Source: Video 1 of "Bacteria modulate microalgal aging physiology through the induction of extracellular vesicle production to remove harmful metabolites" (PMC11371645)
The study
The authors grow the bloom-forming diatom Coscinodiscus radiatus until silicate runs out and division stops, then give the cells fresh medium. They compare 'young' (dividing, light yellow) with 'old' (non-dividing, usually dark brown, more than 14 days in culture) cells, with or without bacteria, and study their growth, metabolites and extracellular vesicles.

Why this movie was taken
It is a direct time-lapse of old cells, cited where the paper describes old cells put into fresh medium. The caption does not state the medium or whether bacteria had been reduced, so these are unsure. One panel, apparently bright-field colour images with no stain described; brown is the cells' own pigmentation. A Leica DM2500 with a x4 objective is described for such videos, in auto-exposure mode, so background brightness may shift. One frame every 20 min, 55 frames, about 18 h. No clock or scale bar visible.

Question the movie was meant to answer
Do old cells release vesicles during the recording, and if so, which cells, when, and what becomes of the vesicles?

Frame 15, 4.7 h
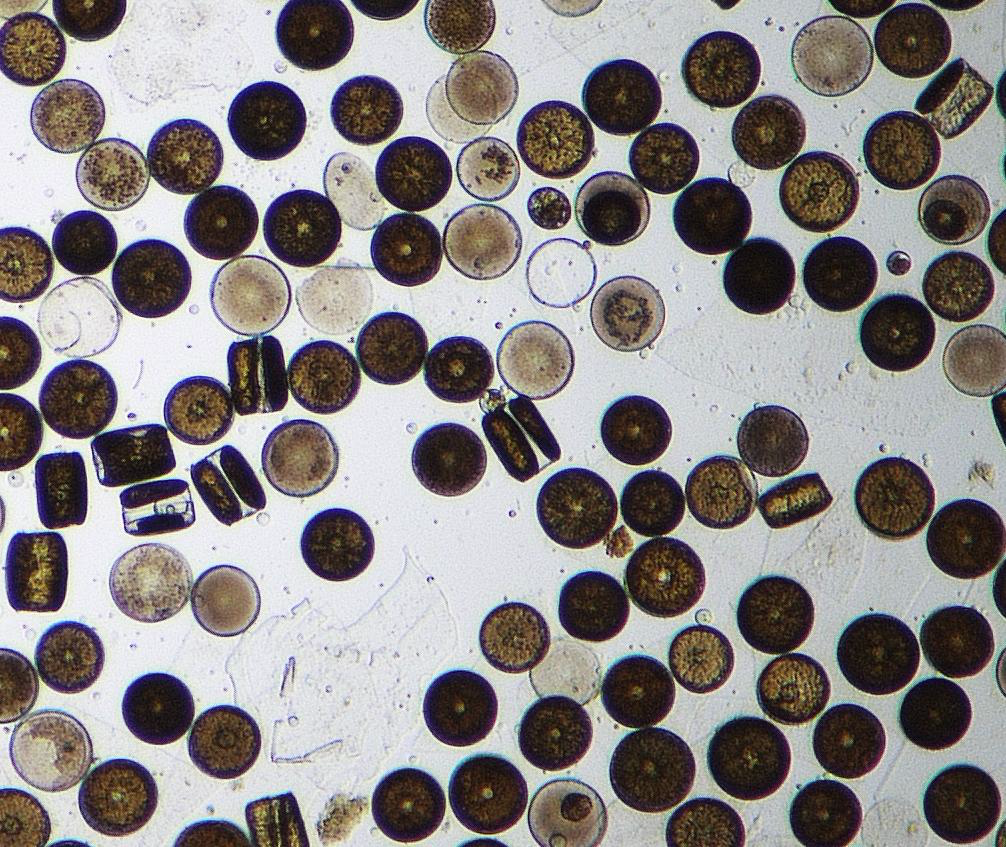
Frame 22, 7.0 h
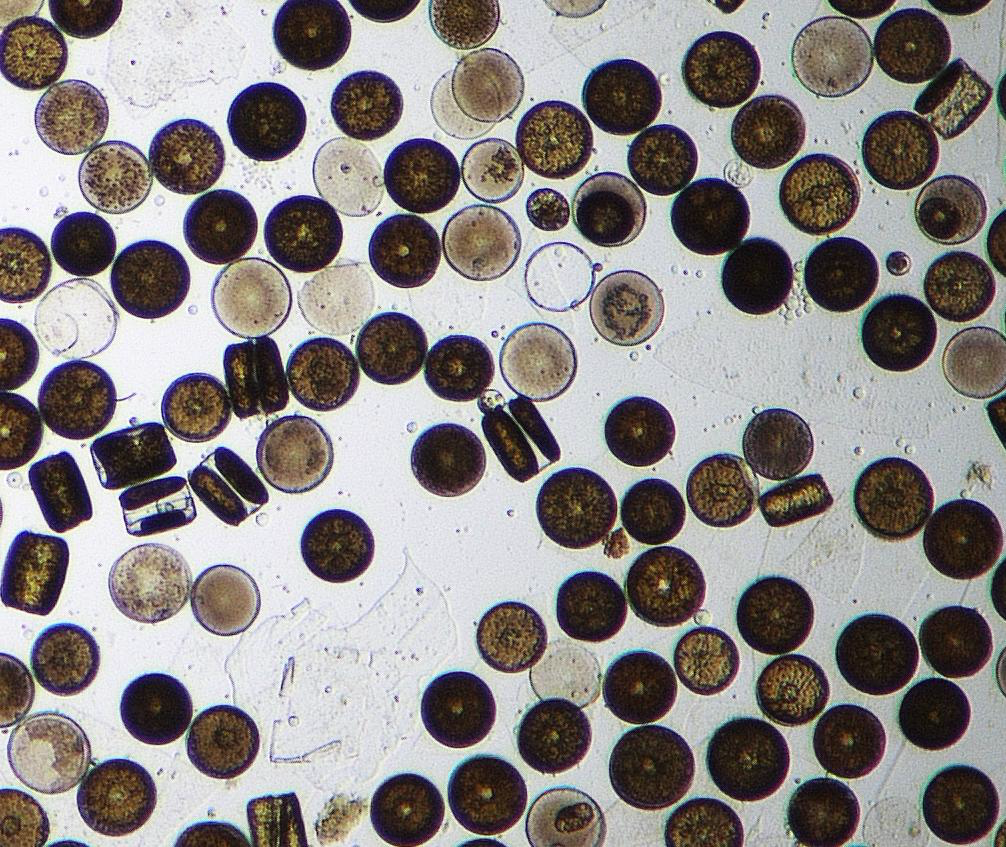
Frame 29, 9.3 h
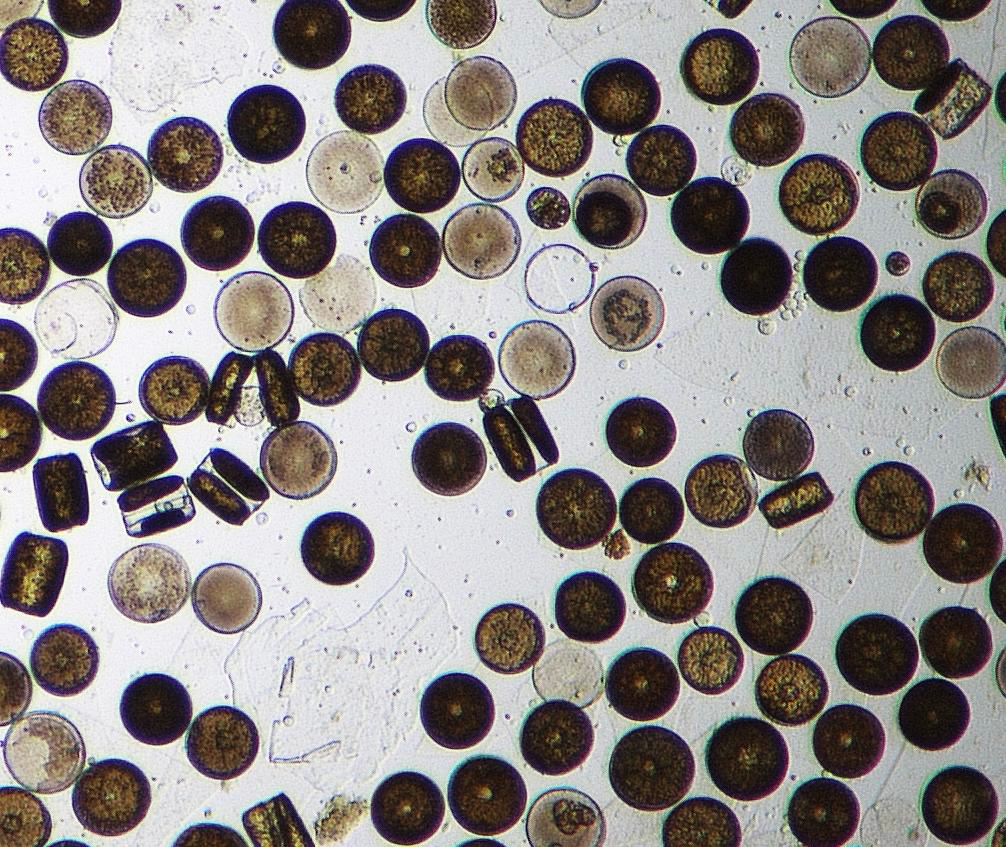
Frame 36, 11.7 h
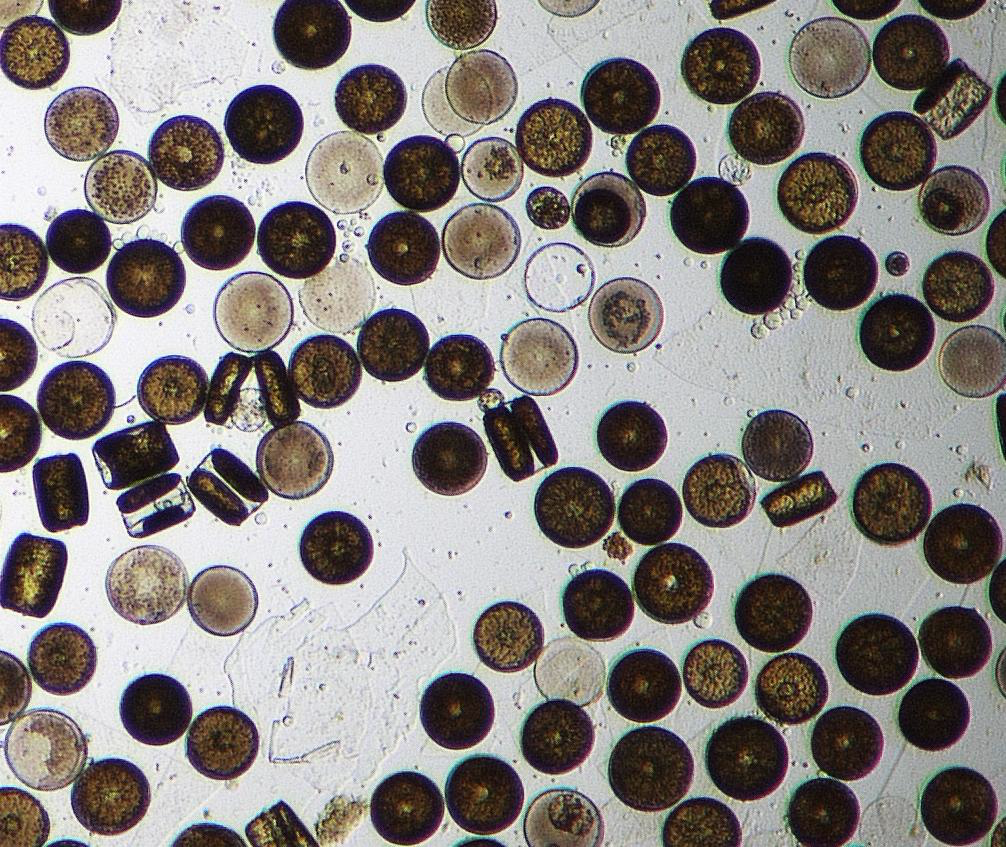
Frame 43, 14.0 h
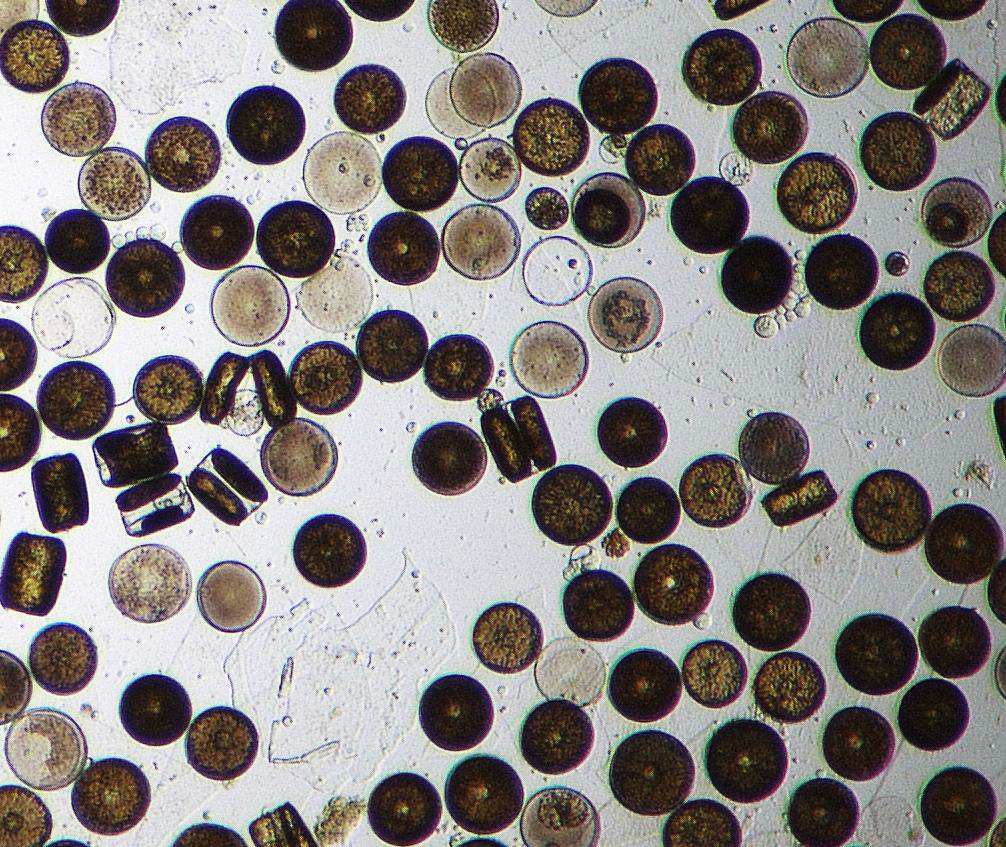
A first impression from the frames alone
Brief, reversible plastid 'flash' in single cells, once soon after a vesicle burst. Seen: the isolated cell has a dark, finely radial interior until about 8.0 h, a conspicuously golden, more open centre at 8.7-9.0 h, streaks at 9.3 h, and is mostly dark again by 9.7-10.0 h. The upper-left cell shows similar golden lightening at 11.7 h, within an hour of the row of spheres appearing on its rim (11.0 h), then regains a radial pattern. Neighbours in the same frames do not change, so exposure is unlikely. Established: in some diatoms plastids move quickly toward or away from the nucleus after light or mechanical stimuli. Inference: plastid or vacuole rearrangement may mark a stimulus, pressure change or membrane-release event inside the cell. The isolated cell showed no vesicles, so the link to release is weak with only one matching case. The notes do not describe these events.

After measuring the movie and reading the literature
Ageing diatoms briefly pale once, then mostly darken
In one 18-hour film, 8 of 48 dark old diatom cells paled in the centre once for about an hour and 7 of these 8 then stayed darker than most other cells, which could mean that they were dividing, although division itself was not seen; vesicles appeared at the same time in 3 of the 8.

What is not shown comes first: none of the 8 paling cells was seen to divide, no side-view cell began dividing on film, and Video 2 gave no paling in 8 traced cells. The cause is inferred.

What is shown is a real cell-by-cell event. Old Coscinodiscus cells look dark because brown plastids crowd the disc. In the isolated cell centre brightness rises from 44 to 76, in the vesicle-bearing one from 44 to 60, over three to five 20-min frames. Debris stays equally sharp and outlines stay round, so tilt and focus are unlikely. Background refreshes at frames 28 and 37 touch some events, but most onsets fall elsewhere.

Eight of 48 dark cells do this, once each, six peaking between 8.7 and 10.3 h. The cut-off is a judgement; the next weaker cell was left out. Seven of eight then stay darker in the centre than nearly all other cells over the same window; the eighth does not. In seven of eight the outer ring lightens within one frame as the centre darkens again, as if pigment drew inward. Ring brightness was not compared with non-flashing cells.

One pass, loose synchrony, inward withdrawal and lasting darkening suggest division. In Video 2, three stacked daughter pairs look darker than single daughters after sliding apart. In this film, side-view pairs keep compact daughters in one girdle for 7 h to beyond the recording, so flashed cells need not part before it ends. Contraction without division fits nearly as well.

Vesicles appear within one frame of paling in 3 of 8 cells. In the named case they are simultaneous, not earlier. Chance is 0.012 given the clustered flash times, with cases chosen after looking and scored unblinded. Against a fixed link, two paling cells show no vesicles, three are unclear or show none clearly, two clusters build slowly by cells that never pale, and the vesicle-shedding cell in Video 2 hardly changes. The reader's link is thus broadened but not established.

The source text passages and the figures that track old cells report no such paling; they link vesicles to later division over days. Plastid movement at division is general knowledge, so I score this as a new case of a known kind. The test needed is girdle-view imaging every minute with DNA and membrane dyes, blind scoring of vesicle onset, and following paled cells for two days.

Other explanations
1) Non-division contraction, turgor or plastid/vacuole event, perhaps with membrane release (about 38%). FOR: inward shift of pigment fits contraction equally well; vesicles first appear within one frame of paling onset in 3 of 8 cells: (145,278) 34/34, (621,97) 28/29, (590,607) 31/32. Chance 0.0003 against uniform times, but 0.012 when drawing from observed flash onsets; onsets were scored by eye, unblinded, and the three cases chosen after looking. AGAINST a fixed link: 2 of 8, (337,548) and (719,67), shed none visible; 2 more show none clearly on a poor background; 1, (659,159), is unclear. Two other clusters, by (756,276)/(839,274) and by (297,240), build gradually without a flash, and the dark vesicle-shedding cell of Video 2 rises only 54 to 57. Other clusters were not audited.
2) Light-driven plastid relocation (about 6%): same lamp for all, yet 8 of 48 respond, once each, at different times.
3) Tilt, focus, exposure, codec (about 4%): debris sharpness drifts smoothly and outlines stay round; but background jumps about 6 grey at frames 8, 18, 28, 37, 46, 55 and frame 28 and 37 touch some events; onsets at 26, 31, 34 and 40 do not.
4) Death or parasite (about 2%): a pigmented pattern returns and lasts to the end.

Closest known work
Nearest opened: PMC11371645 (source). Same species and film; EVs linked to later division over days. Different: no hour-scale paling. Left as new: 8 of 48 cells paling once, and coincident vesicle appearance in 3 of 8.
PMC6124563 (passages opened): Aulacoseira; new valves form after cytokinesis in paired daughters; supports reading the side-view pairs as post-division; no paling in passages read.
PMC7364400 (passages opened): models fast density/volume changes (about 10 s) in large diatoms; not an hour-scale pigment shift.
Search results only, not opened: PMC9886994 (membrane disintegration in silica wall exocytosis); PMC11663583 (chloroplast calcium signals); PMC6821873 (parasite-induced plasmolysis in C. granii).
Plastid movement around diatom division is general knowledge, recalled and not checked; a match in older literature is likely.

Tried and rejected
Automatic vesicle-onset detection failed: pale shells and drift gave the largest steps and known clusters were mistimed, so onsets are by eye and no population rate is given. A consistent swelling or shrinkage of the outline was not found. Side-view onset of division: none. The cluster left of (659,159) fits (621,97) by position and time. Excluded: (609,211), an off-centre cell with early jumps; (422,176), a slow step (52-56 to 43 by frame 34); (822,813), rise 0.17. My first explanation of the outer-ring steps as keyframes was wrong and is withdrawn.

